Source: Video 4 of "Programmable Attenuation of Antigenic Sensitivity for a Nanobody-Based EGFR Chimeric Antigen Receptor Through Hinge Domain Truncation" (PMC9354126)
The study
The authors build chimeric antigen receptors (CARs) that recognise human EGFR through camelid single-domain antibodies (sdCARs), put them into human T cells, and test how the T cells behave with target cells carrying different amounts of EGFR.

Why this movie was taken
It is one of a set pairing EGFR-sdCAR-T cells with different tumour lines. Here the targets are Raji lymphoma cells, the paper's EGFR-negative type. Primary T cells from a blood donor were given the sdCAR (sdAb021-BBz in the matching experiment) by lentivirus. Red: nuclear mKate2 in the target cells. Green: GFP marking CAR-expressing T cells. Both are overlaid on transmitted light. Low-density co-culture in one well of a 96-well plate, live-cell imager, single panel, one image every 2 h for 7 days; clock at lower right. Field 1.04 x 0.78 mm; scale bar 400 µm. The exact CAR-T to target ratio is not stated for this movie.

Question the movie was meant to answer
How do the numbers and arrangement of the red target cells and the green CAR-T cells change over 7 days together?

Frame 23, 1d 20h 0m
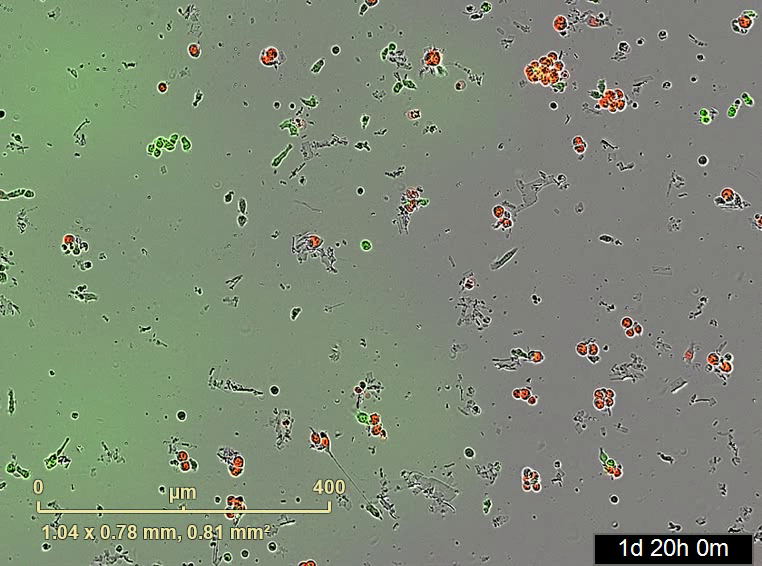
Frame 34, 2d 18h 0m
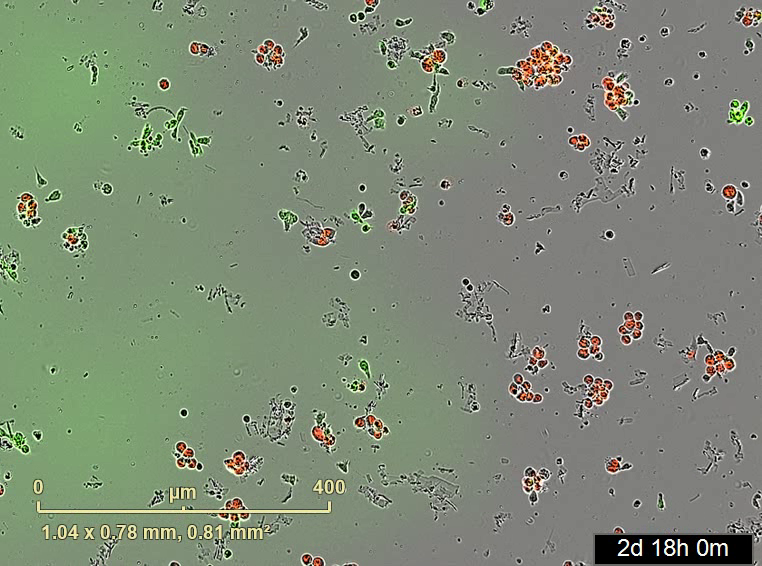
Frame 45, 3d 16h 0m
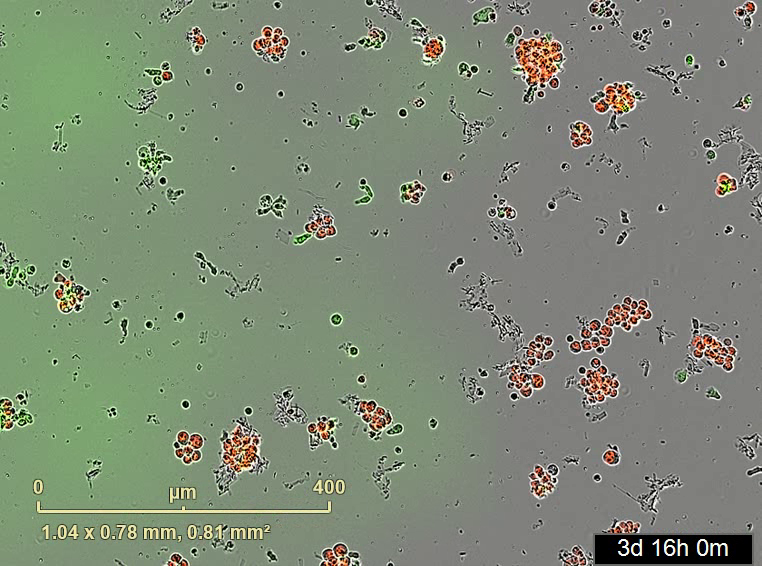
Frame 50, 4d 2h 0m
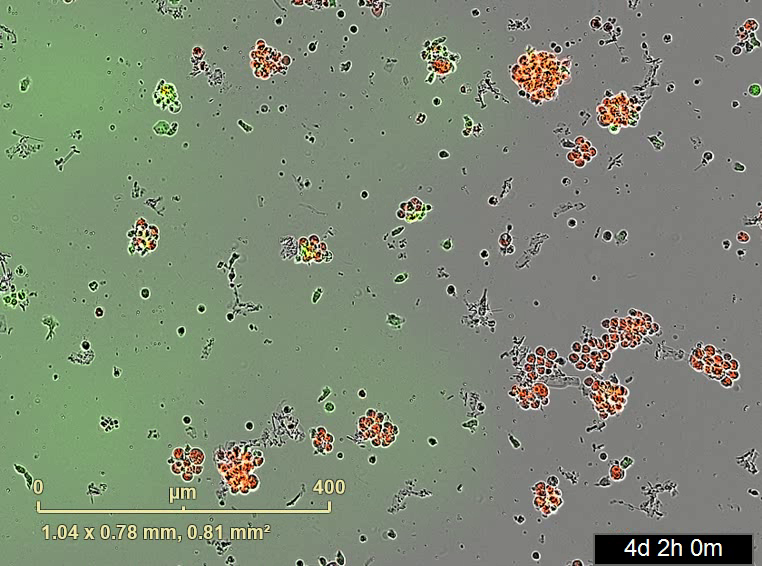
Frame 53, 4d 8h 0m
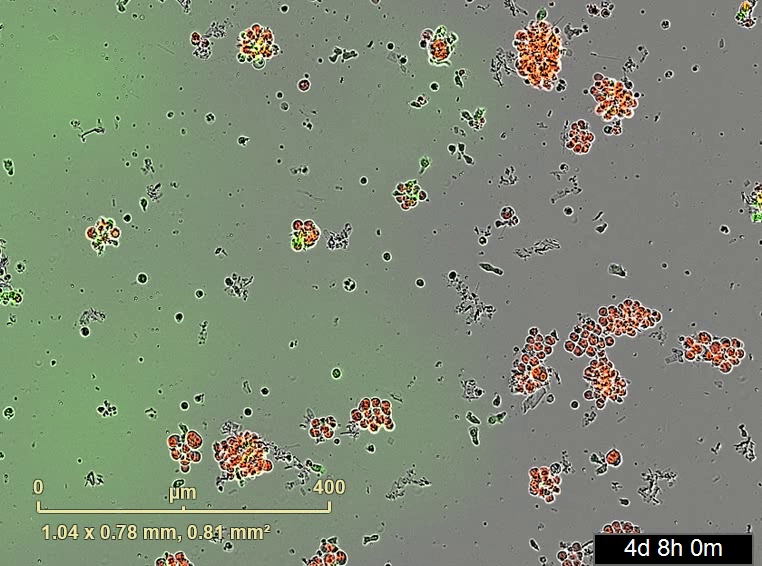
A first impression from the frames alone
A Raji cell held by a GFP-positive pair is released, then stays a single, enlarged, bright cell for over four days while its neighbours form clones. Seen: GFP-positive cells hold one or two Raji cells here until about 2d 8h. One bright mKate2 nucleus remains after they leave. A lone Raji cell then sits at about the same place to 7d 0h and becomes conspicuously large. It never forms a clone, although clones within a few hundred µm reach many nuclei; it only gains a small pale neighbour around 5d 18h. Inference: this may be a sublethal outcome of T-cell contact, such as growth arrest, failed cytokinesis or polyploidy. The notes describe the contact and the late large cell separately and do not link them. One case cannot show cause.

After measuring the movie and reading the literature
A T-cell-held lymphoma cell grows instead of dividing
One lymphoma cell held by a green T cell for its first two days grew about threefold in nuclear area and never formed a colony, but most other cells touched by T cells went on dividing and some cells were oversized before any touch, so the cause is open.

Missing first: no Raji-only or mock-T well, and no DNA or cell-cycle reporter, so cause and ploidy are untested.

Seen, in 1 of 1 cell: a lone Raji cell low in the right half is one object in every frame from 2 h to 7 d. A dim green T cell holds it already at 2 h; a second green cell is present from frame 21; both leave by about 2d 8h-2d 10h; faint green cells touch it again at about frames 46-58. Its nuclear red area triples, 62 to 207 µm², as does integrated red, while mean red falls slightly. It founds no clone, while many neighbours do. The rise starts during the hold. The nucleus has two lobes at frame 23 and one mass soon after, which suits a failed division, but overlap cannot be excluded and the red curve is smooth rather than stepped.

Is the T cell responsible? The evidence is split. Against: two founders were oversized when first seen, one of them about 20 frames before T cells crowded it. Of six Raji founders or groups with scored green contact, three grew as clones, one divided, and only two are large, one of those already large; three contacted Ramos clones grew too. So contact in general does not stop division. For: all three cells I watched go from ordinary to large, including a Ramos cell I first described wrongly as uncontacted, had T cells on or beside them before or during growth. None enlarged with no T cell near. The dividing cells were mostly touched later or as groups, so an early hold on a single cell has no matched control. Founder 561,30, which seemed to show re-fusion, also carried small dark cells, and its fall in red at frames 7-8 could be a second cell leaving.

The source paper reports population counts, with Raji not killed, and CAR-T CD69 on Raji near the no-target level. Its Fig 4E shows low but measurable CAR-Jurkat binding to EGFR-negative Ramos, which makes the hold itself unsurprising. It does not describe the large cell.

Giant, poorly cloning lymphoma cells formed by incomplete cytokinesis are known from Hodgkin lines, and survival after sublethal T-cell contact is known in other targets. I therefore call this a new case of a known kind: intrinsic failed division or re-replication about 45%, a T-cell contribution about 30%. What is new is one Raji cell enlarging under an early bystander hold. The test is how often single cells become large in Raji alone, with mock T cells and with CAR-T cells, imaged every 10 min with DNA and cell-cycle reporters.

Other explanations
(1) T-cell contact (sublethal damage, cytokine, mechanical hold, alloreactivity) caused or helped the failure to divide (about 30%, raised from 20%). For: 3 of 3 ordinary-to-large cells had T cells near; contact precedes growth here and in the Ramos cell; Fig 4E shows some CAR-Jurkat binding to EGFR-negative Ramos, up to about 9% doublets for the longest hinges versus about 3% for wild-type Jurkat, so holding without EGFR is plausible; sublethal hits are known (PMC8410835). Against: 4 of 6 contacted Raji founders or groups divided; CAR-T CD69 on Raji is near the no-target level; n=1 early hold.
(2) T cells gather on abnormal large cells (about 12%). For: 433,64. Against: the present cell was ordinary when first held.
(3) Fusion with or engulfment of another cell (about 9%). For: smooth red rise is not decisive, bodies merge elsewhere. Against: no red partner seen arriving before frame 66.
(4) Swelling of a dying cell or a display/focus effect (about 4%). Against: stays red and refractile for 4 more days; mean red falls only slightly while area triples.

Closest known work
Nearest opened paper: PMC5432067 (opened). It states that giant Hodgkin-Reed-Sternberg cells arise by incomplete cytokinesis and re-fusion of tethered sisters, that some have a single enormous nucleus, and that big cells form clones poorly. Same: enlarged, poorly cloning cell of a human B-lineage lymphoma. Different: Hodgkin lines, no T-cell contact. Left as new: one Raji cell enlarging under a bystander CAR-T hold, cause unknown. The original report it cites, PMC3870723, could not be opened.
PMC8410835 (opened): targets survive CTL contacts with reversible nuclear-envelope and DNA damage. Different: antigen-specific, hours; no giant survivor in the passages read.
PMC11956947 (opened): melanoma cells survive weeks of CTL attack in G1 arrest, as individual cells. Different: antigen-specific; no enlargement in the passages read.
PMC11269155 (opened): review of polyploid giant cancer cells. Different: mainly drug, radiation or hypoxia stress.
PMC9103004 (abstract only): IFN-gamma + TNF induce melanoma senescence.

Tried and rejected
Identity swap: rejected by the full-rate track. First founder contact score: fails its positive control (433,64 scores 0.03 though T cells surround it). Second score with local background: recovers this cell (10 of 28 frames) and 433,64 (4 of 28), but misses the brief touch on 561,30 and dim or GFP-negative T cells, so its 30 of 37 low-contact Raji founders are not a clean uncontacted group and no rate is claimed. Circle fitting misses packed cells; no frequency claimed. Stepwise genome doubling: not favoured by BIC. Late pale neighbour as a bud: unresolved at 2 h. My first account of the Ramos cell as uncontacted: withdrawn. Literature searches surfaced no report of T-cell contact producing giant non-dividing Raji cells; the search covers titles and abstracts only.

